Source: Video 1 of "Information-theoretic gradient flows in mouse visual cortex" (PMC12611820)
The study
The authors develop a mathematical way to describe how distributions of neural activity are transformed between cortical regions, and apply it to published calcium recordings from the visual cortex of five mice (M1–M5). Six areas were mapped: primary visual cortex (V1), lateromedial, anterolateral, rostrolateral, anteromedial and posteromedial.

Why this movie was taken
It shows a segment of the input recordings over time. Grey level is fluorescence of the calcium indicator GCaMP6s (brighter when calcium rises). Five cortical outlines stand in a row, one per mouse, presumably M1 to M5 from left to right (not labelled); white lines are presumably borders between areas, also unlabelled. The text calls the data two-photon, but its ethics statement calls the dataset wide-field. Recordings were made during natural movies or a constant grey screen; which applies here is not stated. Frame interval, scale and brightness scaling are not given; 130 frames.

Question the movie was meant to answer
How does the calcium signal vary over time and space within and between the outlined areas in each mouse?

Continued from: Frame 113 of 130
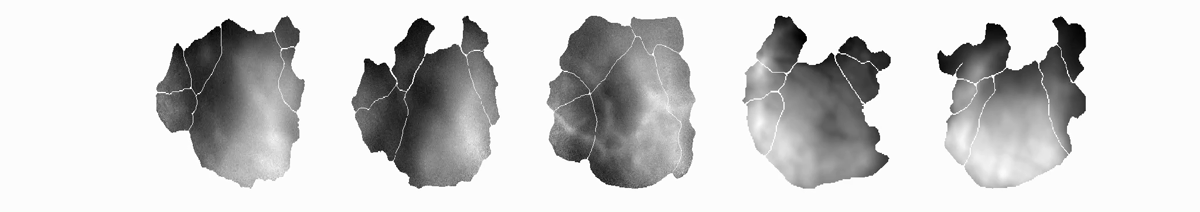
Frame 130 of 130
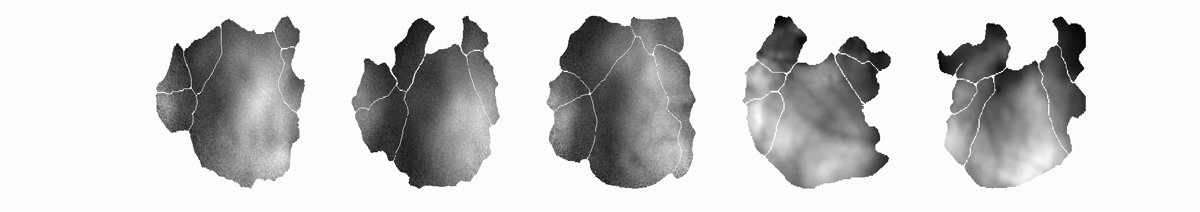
The fifth mouse first spreads activity through V1, then confines it posterior-medially. Calcium fills central V1 by frames 116–119 and holds until about frame 124, after which anterior-lateral V1 dims, steeply by frame 130. The low spans V1's lateral border, as in frames 5–6, while the posterior-medial focus stays strong. Linked maps losing drive near the vertical meridian could explain this, as could shared inhibition.

The fourth mouse does nearly the opposite: central V1 dims to about frame 124 while its lateral area stays active and fixed, probably vascular streaks sharpen, then V1 recovers from frame 127, mainly posterior-medially. Any shared drive is therefore filtered by each cortex.

The third mouse's front area dims by frame 116 as anterior V1 briefly rises. Its bands lose their brightness over frames 115–127 and are turning dark by frame 130, and vascular marks in the first two mice do the same. The same reversal came at a similar delay after the frame 15 burst, at about frames 31–33, although the neural patterns differed. A slow rise in blood volume after stimulus onset fits better than scattered light from active neurons; in mouse visual cortex, blood signals start later and last longer than the calcium response (PMC11002944). The first and second keep posterior-medial V1 activity, but it falls by roughly half relative to the grain, as expected when sustained drive wanes.

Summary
Mouse V1 receives retinal input through the thalamus and exchanges signals with higher visual areas. GCaMP6s reports the pooled firing of each patch as a slow calcium signal. The first three mice stay weakly active until a sharp V1 rise at frame 15, then shift activity among anterior, lateral and posterior-medial V1 until their patterns collapse at frame 92. They switch on again at frame 106, move activity posterior-medially by frames 108–113, and hold it there, weakening, to frame 130. The fourth and fifth mice recruit V1 and lateral areas by frames 8–9, lose this pattern at frame 46, regain it around frame 54, lose it at frame 91, and re-engage by frame 99. Because these collapses are abrupt and regularly spaced, they are probably trial boundaries or baseline resets, each followed by a baseline period and then stimulus onset. Spacing and wait are 91 and 14 frames in the first three mice and 45 and about 8 in the others, so all five may share one trial timing sampled at two frame rates. Activity after onset probably combines visual drive with each animal's internal state, which the movie cannot separate, and slow blood-volume changes.

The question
The movie answers this partly. Within V1, calcium forms foci and broad gradients that shift over a few frames (15–27, 106–113). Between areas, V1 and its lateral neighbours often rise together (frames 9, 54, 99), whereas the anterior-lateral area is often low when V1 is high, most clearly in the fifth mouse (frames 20, 61, 130) and reversed at frame 92. The first three mice share onsets but recruit partly different regions. Each outline appears to be stretched over its own grey range in every frame, so the movie shows which places are higher or lower, not whether a whole cortex brightens. Unknown time base, area labels and stimulus also prevent comparison of speeds, and correlated timing does not show which area drives another.

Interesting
After both onsets (frames 15 and 106), three mice move activity from anterior or lateral towards posterior-medial V1, with different details and partly sooner the second time. This could reflect drive moving towards the peripheral visual field, or spread within V1. The shift is clear, its cause uncertain. Retinotopic mapping and repeated, spatially shuffled films would test it.

In the third mouse, a front-area focus appears by frame 81, before central V1 peaks at frame 85, although posterior-medial V1 is already bright. Feedback, a spontaneous wave or separately timed visual drive could explain it. My confidence is low, from one event. Faster imaging over many trials, with the front area silenced, would show whether V1 depends on it.

Fixed bands and patches in the first three mice are brighter than the tissue around onset, reverse to dark about 16–20 frames later, stay dark until the reset at frame 92, and repeat the course up to frame 130. They are probably vessels that fill with blood after the neurons respond; uncorrected wide-field fluorescence falls as blood absorbs light (PMC12119086). I am fairly confident of this, though a shifted baseline could add to the early brightness. A vessel map and calcium-independent excitation (near 405 nm) would test it.

